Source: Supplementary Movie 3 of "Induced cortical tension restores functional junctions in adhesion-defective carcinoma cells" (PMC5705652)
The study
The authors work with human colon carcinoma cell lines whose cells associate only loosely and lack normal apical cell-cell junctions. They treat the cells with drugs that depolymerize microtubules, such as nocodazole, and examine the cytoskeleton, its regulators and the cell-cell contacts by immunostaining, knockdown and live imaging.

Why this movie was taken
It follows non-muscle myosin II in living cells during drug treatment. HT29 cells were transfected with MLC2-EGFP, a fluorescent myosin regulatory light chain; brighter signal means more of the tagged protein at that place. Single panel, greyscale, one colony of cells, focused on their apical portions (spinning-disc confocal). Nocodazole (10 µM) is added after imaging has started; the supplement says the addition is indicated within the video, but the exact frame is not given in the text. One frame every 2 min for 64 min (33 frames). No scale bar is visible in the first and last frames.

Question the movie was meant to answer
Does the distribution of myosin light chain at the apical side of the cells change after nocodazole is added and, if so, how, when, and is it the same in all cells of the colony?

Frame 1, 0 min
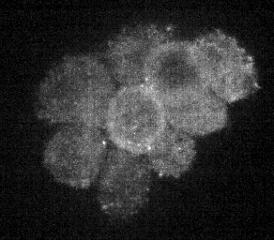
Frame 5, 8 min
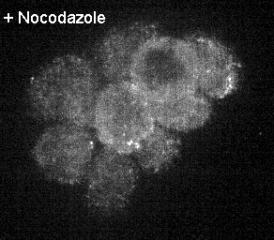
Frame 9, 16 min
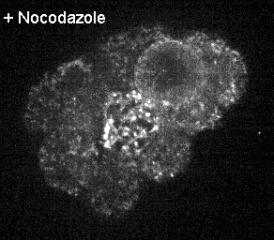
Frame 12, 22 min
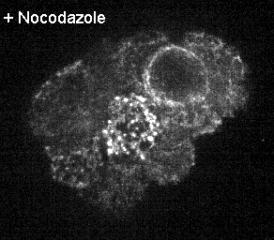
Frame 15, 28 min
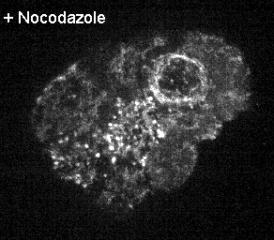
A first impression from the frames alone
The first cell to respond is the one that already carried a cortical myosin band and contact foci before the drug. In the frames, the central cell goes from diffuse signal at 8 min to dense clusters at 10 min and a near-continuous ring at 12 min, while its neighbours stay largely diffuse. Before the drug it had the clearest complete soft peripheral band and recurrent foci at its lower contacts. The next cell to build a ring, the dim-centred neighbour, also had a broad pre-drug halo. It is established that microtubule loss can activate Rho through GEF-H1. I infer that cells may sit at different distances from a contractile threshold, and that baseline cortical myosin predicts how soon each one crosses it. The jump within one frame looks switch-like rather than graded. A mechanical or medium-exchange trigger at drug addition is possible because no vehicle control for myosin is shown.

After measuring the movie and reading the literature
First cell to respond was not visibly primed
When microtubules were dissolved in one colony of nine scored cancer cells, one central cell clumped its myosin first, but across the nine cells the myosin band seen before the drug did not predict who responded early.

Tests that could not be run come first: no z-stack, microtubule marker, RhoA sensor, second myosin colony or live-myosin vehicle control exists here. The test that could be run, pre-drug rim against latency over nine cells, came out against the claim.

Nocodazole dissolves microtubules, frees GEF-H1 and drives myosin contraction; the paper shows this in fixed HT29 cells, where condensed phospho-myosin is lost with GEF-H1 siRNA or Y-27632. The first reader proposed that the first cell to respond already carried a cortical myosin band.

The event is real. One of nine cells, the central one, is diffuse at 8 min and by 10 min has doubled granularity, with spot area rising from 2 to 11%. It remains first, or joint-first at the lowest threshold, in all 60 outline-jittered runs. It is less switch-like than it looks: about half of the rise occurs in the first interval and the plateau comes at about 16 min. Small rises in three neighbours at 8 min coincide with the stage shift and are uncertain.

The rule fails. Two cells had strong rims. By thin-rim signal they are level (0.107 and 0.101), the central one marginally first, which favours the first reader's description; by rim/interior ratio the dim-centred neighbour is stronger. Yet the central cell is first and the dim cell ranks eighth, eighth, seventh or fifth depending on threshold. The first reader called it next; it is next to build a smooth ring, whose thin arc starts near 12-14 min. Across nine cells neither rim measure predicts early response (rho -0.17 to +0.25), and without the central cell the sign reverses. Nine cells in one colony cannot exclude a weak effect.

In the DIC movie of another colony, onset is again staggered. The one cell blebbing at the start went quiet and resumed at about 39 min, after neighbours at 22 and 31 min. This is blebbing, not myosin, and one cell.

The two strong-rim cells are the two most enclosed. I infer that rounding, overlap and focal plane account for much of the rim; this is untested. The paper already links enclosure to ring-shaped contraction, and Fig. 5e follows the dim cell.

A mechanical contribution at drug addition remains possible. Threshold-like, GEF-H1-dependent Rho dynamics are known in single cells. What is left is ordinary cell-to-cell variation in a known response, with its cause unmeasured.

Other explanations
1. Baseline cortical myosin sets distance to threshold (first reader). For: top thin-rim cell is first (1 of 2 high-rim cells). Against: the other high-rim cell ranks 5-8 of 9; rho about 0, wrong sign without the central cell. About 8%.
2. Focal plane/height affects the order. For: single plane, frame 4-5 disturbance, dim cell perhaps cut deeper so clusters appear inside its ring only from about 26 min. Against as cause of the central response: outline similar in frames 5-7 while spot area rises 2 to 18%. About 35% as a contributor to ranking, under 5% as the whole central response. Not testable without z-stacks.
3. Mechanical or medium-exchange trigger. For: addition and ~13 px shift coincide; small 8-min rises in three neighbours; no live-myosin vehicle control. Against: p-MLC2 condensation is lost with Y-27632 and GEF-H1 siRNA (fixed cells), RhoA FRET rises at 2-6 min in one cell. About 7%.
4. MLC2-EGFP expression. For: central cell brightest (111). Against: right-middle cell equally bright (110), responds at 14 min; rho +0.01 to -0.28. About 5%.
5. Enclosure by neighbours. Rho +0.07 to -0.52 depending on threshold: a possible weak link to strong response, not established.
6. Cell-cycle state: no marker, not testable.

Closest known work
NEAREST, opened: PMC5705652 (source). Same movie; reports onset within 10 min and ring versus irregular mode by position. Left over: per-cell order and the failed rim prediction.
PMC7710677 (opened passages): nocodazole releases GEF-H1 and stimulates Rho/myosin dynamics in U2OS; single cells switch dynamic state with GEF-H1 concentration, with high cell-to-cell variability in pulse regularity. Differs: single adherent cells, GEF-H1 not baseline myosin.
PMC4328143 (opened passages): threshold in cortical contractility, zebrafish progenitors, LPA. Differs in cells, stimulus, outcome.
PMC13559774 (opened passages): paclitaxel/nocodazole, GEF-H1, myosin II; no baseline-latency test in the passages read.
PMC11966648 (abstract only): Rho-GEF-H1-myosin model with bifurcations.
No paper found testing baseline cortical myosin against nocodazole latency (7 searches, openly licensed papers only).

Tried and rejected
Rim ratio, thin cortical rim, foci, intensity and enclosure were each tried as predictors; none was consistent over thresholds. My first statement that the dim cell's band was simply clearer is withdrawn: by thin rim the two are level. Outline jitter (60 runs), two filter scales and four thresholds: first place is robust, ranks of later cells are not (upper-right moves from 12 to 32 min, bottom from 12 to 24 min, lower-right from 21 to never). Overlap zones were excluded; residual registration error at most 1.8 px. The measurement detects the visible central and dim-cell events (positive control). The Movie 1 activity score missed the right-hand cell's visible edge blebs at about 16-18 min, so it is used only with the pictures.

